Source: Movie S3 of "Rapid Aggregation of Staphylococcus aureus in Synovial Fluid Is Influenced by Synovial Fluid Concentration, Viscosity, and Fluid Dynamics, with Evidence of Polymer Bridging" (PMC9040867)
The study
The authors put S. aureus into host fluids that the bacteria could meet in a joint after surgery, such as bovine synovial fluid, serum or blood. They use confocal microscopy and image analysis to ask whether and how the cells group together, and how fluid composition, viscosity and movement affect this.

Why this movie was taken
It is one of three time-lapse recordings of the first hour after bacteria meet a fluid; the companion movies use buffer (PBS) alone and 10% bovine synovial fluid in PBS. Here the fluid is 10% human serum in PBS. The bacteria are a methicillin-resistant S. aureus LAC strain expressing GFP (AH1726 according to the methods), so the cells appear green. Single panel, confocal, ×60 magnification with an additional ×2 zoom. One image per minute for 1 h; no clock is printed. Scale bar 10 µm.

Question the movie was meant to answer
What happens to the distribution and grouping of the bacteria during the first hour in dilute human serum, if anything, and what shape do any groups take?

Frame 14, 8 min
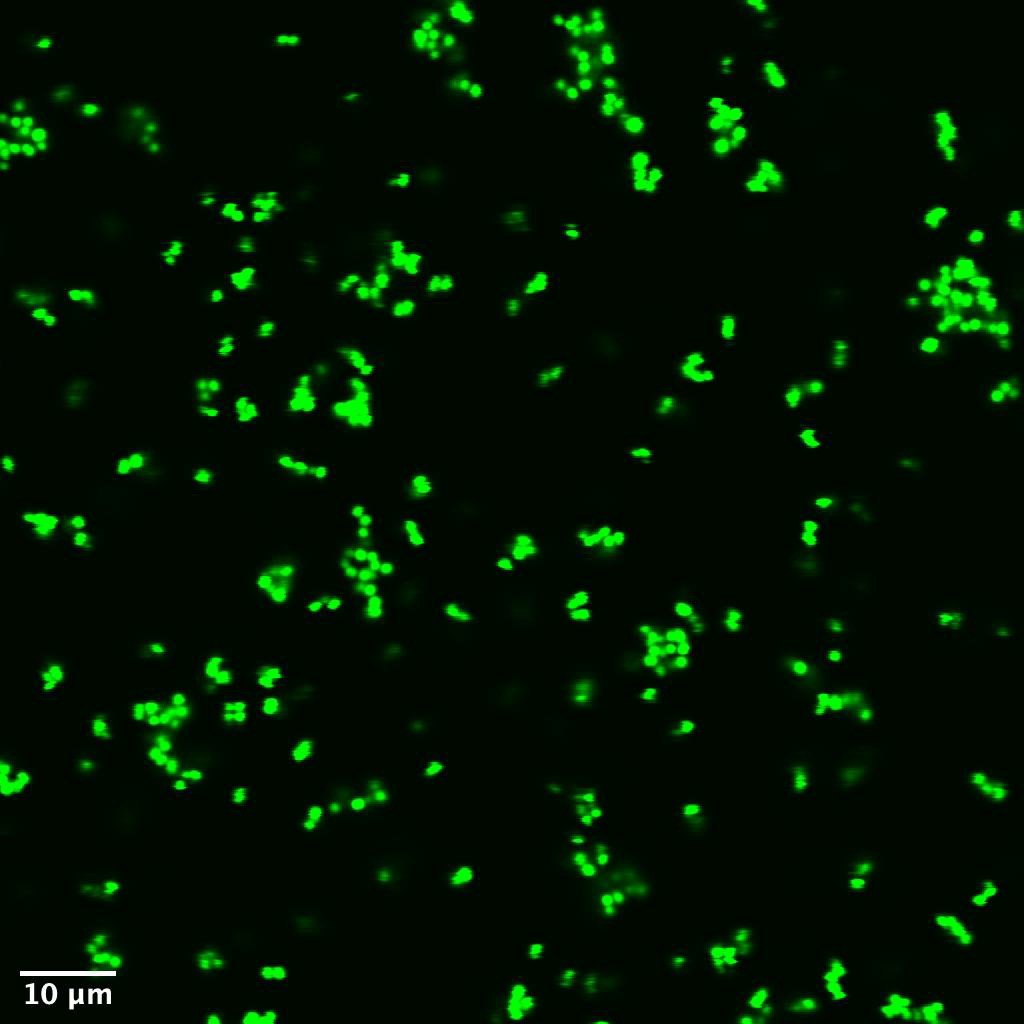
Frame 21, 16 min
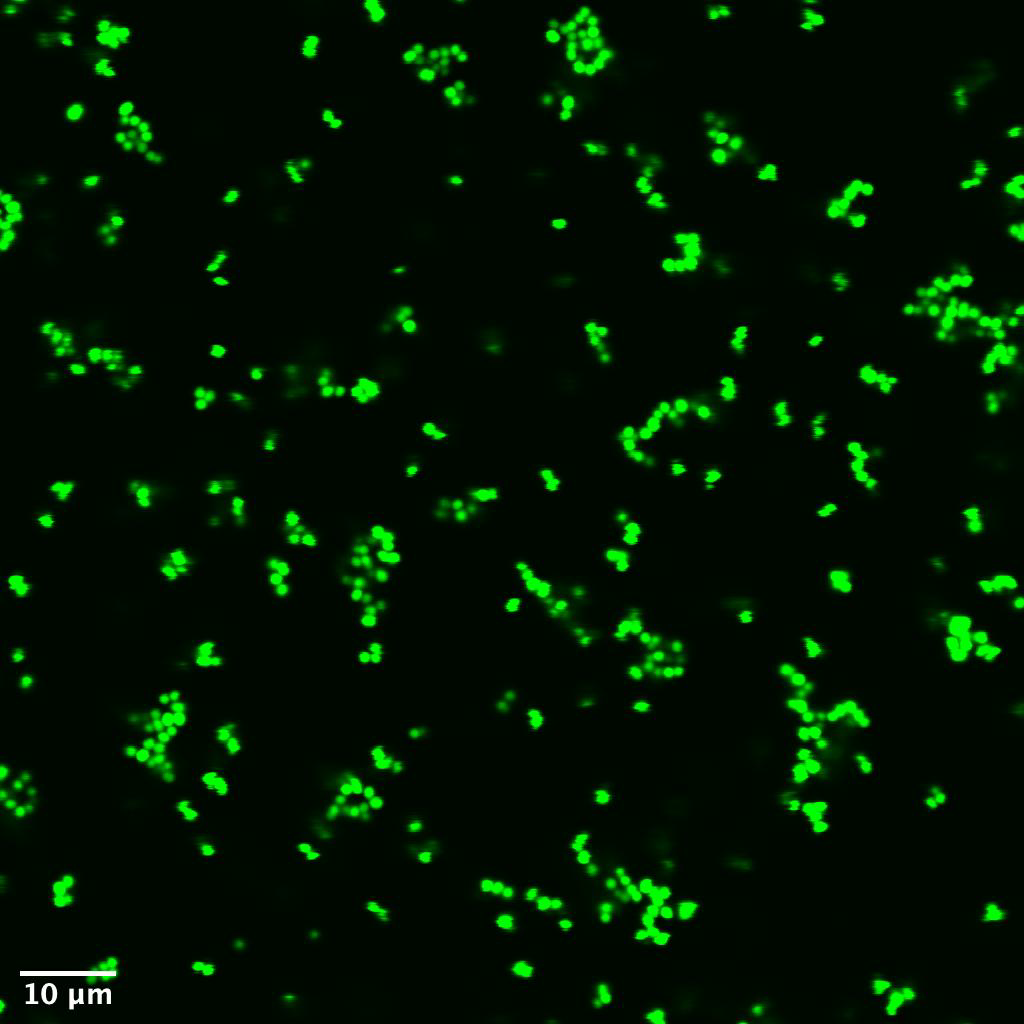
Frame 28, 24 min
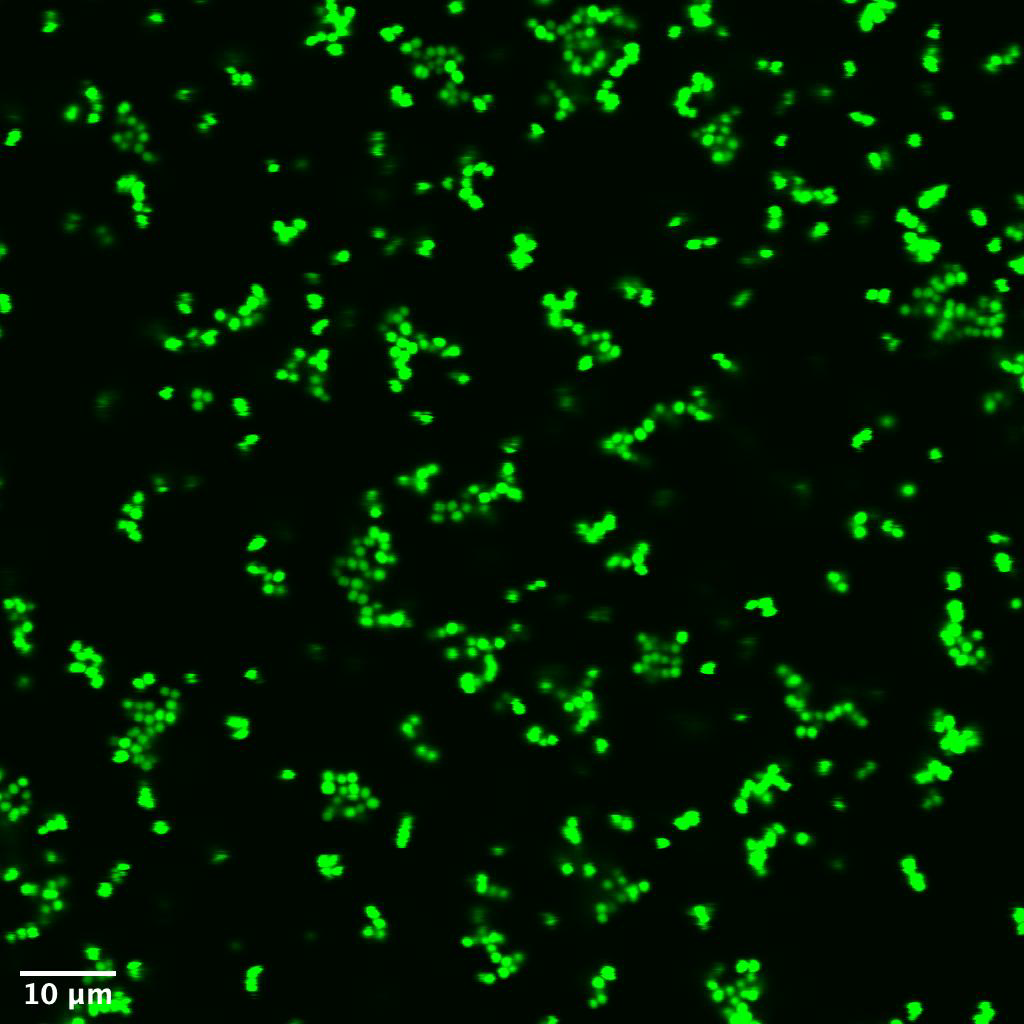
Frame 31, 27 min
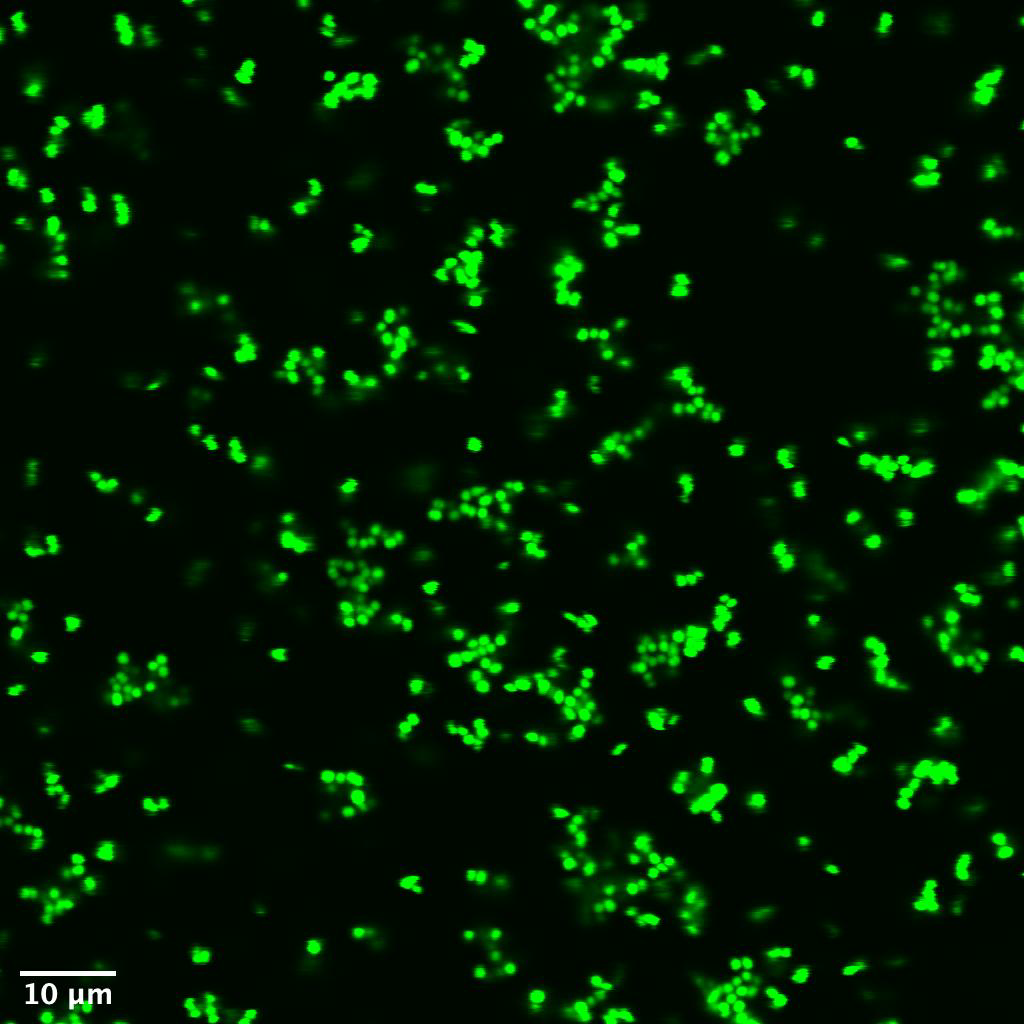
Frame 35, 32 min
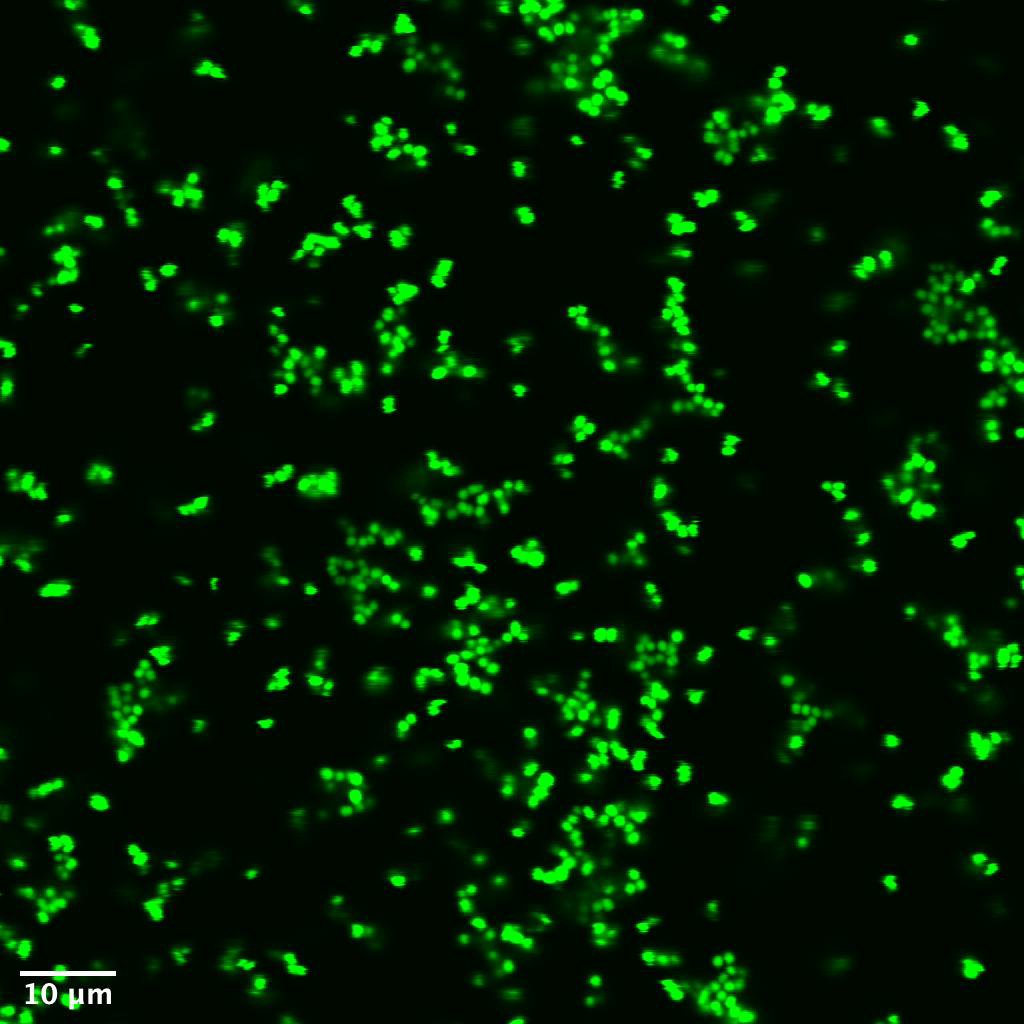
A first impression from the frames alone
Captured clumps seem to spread into flat, regularly spaced sheets on the glass. The patch right of centre is a tight bright cluster at 5-7 min and by 10-14 min a flat, almost square array of separate cells, which it keeps past 40 min. The right-edge clump is dense at 16-17 min and an open rounded patch by 20-22 min. The top group also opens after about 20 min. Clumps in the drift look denser. Glass adhesion may therefore win over cell-cell cohesion, so a clump wets the surface. The open shapes would then partly be a product of the glass, not the intrinsic form of serum aggregates. Detector saturation in bright newcomers could hide gaps that bleaching later reveals, so this needs a control. The near-square order may also preserve tetrads from perpendicular division planes.

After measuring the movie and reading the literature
Clumps seem to open, but stuck cells stay
Clumps of Staphylococcus aureus that settle on glass in dilute serum look as if they spread into open sheets, but cells that stay put long enough to track do not move apart; dimming of over-bright cells and changes of focus or tilt probably reveal gaps that were already there, while one loose clump really rearranges.

What cannot be tested comes first: there is no z-stack, no non-stick surface and no suspended aggregate, so neither adhesion nor focus can be shown as a cause. The tracking also misses opening within the first minute.

Staphylococcus aureus clumps landing on glass in dilute serum look as though they relax from tight balls into open sheets. The look is real in the named patches, but tracked cells do not move apart. Of 69 separate groups of at least four stuck cells, none grew by more than 10% and two by more than 5%; the median is 0.996. A 10% expansion imposed on similar tracks is read as 1.078. The 561 neighbouring pairs unsaturated from the start keep 0.999 of their distance, the result the first reader said would refute the idea. Pairs that begin clipped end slightly closer (0.967 after matching brightness); 18 of 177 grew by more than 10% and 34 shrank as much. Buffer and synovial-fluid movies agree: 5 of 227 and 0 of 175 groups grew over 10%.

The patch right of centre fits at 0.95-1.0 between frames where most cells match, and its bright area falls. Its square array is not one fixed sheet: another pattern shows at frames 30-40 and the earlier one returns at 42, with 11 of 11 cells matching. Layers at changing focus, or tilting, are inferred. Pooled neighbour angles show no fourfold order.

Why gaps appear is less certain. Saturation falls as cells age, and strong gain with clipping refills gaps. But the gain needed is about 3-8, while the matching gain is typically 1.5, and unsaturated cells dim only about 1.5% per frame. Bleaching out of saturation is therefore only part; out-of-plane cells, focus or tilt probably supply the rest.

One of three named clumps truly changes: the right-edge clump shifts about 1.7 um and opens between frames 23 and 24, then closes partly and becomes an arc. That suggests a loose clump rearranging, not wetting. The top group enlarges after frame 24 as new cells join.

The passages and figures read in the source paper do not discuss spreading. The nearest paper opened assumes spread or rounded aggregates in simulations; another reports that synovial fluid inhibits attachment to glass. Nothing positive is left as new, so this is filed as an artefact of display and focus.

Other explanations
1) Clump wets the glass because adhesion beats cohesion: about 5% as a general process. For: glass-bottomed dish; one of three named clumps opens at frames 23-24. Against: the counts above, falling area, and that clump goes on changing. Adhesion itself is untested: no non-stick surface or suspended aggregates.
2) Single loosely attached clumps topple or swap pieces: about 75% for the right-edge clump, n = 1; change seen, toppling against other rearrangement untested.
3) Accretion enlarges the top group after frame 24: about 85%, n = 1. New cells visible; older cells stay at 0.98 (12/17 matched at 20->28).
4) The square array is a changing optical section of a layered patch, or a tilting patch: about 75%, n = 1. For: switch at 30, return at 42. Against a field-wide focus step alone: a mid-left patch scarcely changes at frame 30 (0.89 to 0.84).
5) Tetrads keep square order: about 5% for the field; no fourfold preference. Not tested on single landed patches.

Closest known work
Nearest: PMC4774936 (passages opened): simulated biofilms from rounded or spread aggregates; supposes that some aggregates spread on a surface. Same idea; differs in that shape is imposed, not observed, and no S. aureus.
PMC7164621 (passages opened): S. aureus in synovial fluid on cover-glass, same microscope model; synovial fluid inhibits attachment to glass and other materials. Differs in fluid and in not following clump shape.
PMC8949161 (passages opened): S. aureus in BSF, plasma and lab medium over hours; widely spread thin biofilm in medium, thick sparse patches in BSF. No post-landing spreading.
PMC7427965 and PMC4807362: abstracts only.
Left as new: nothing positive; a negative check on this movie.

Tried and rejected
Clipping plus bleaching as the whole cause: matching gain is only about 1.5, too little to make a full blob. Clipping hiding a real expansion in tracked pairs: strong gain biases spacing (7% at 4, 17% at 6), but matched correction leaves 0.967. A field-wide focus step as sole cause of the frame-30 switch. Rigid fit of the right-edge clump: too few matches. PBS close pairs (<1.2 um) 0.927, PBS short tracks 0.941 and saturated PBS pairs 0.962 all contract; unsaturated PBS pairs 0.999; cause not settled. A check gave no output; redone as checks.

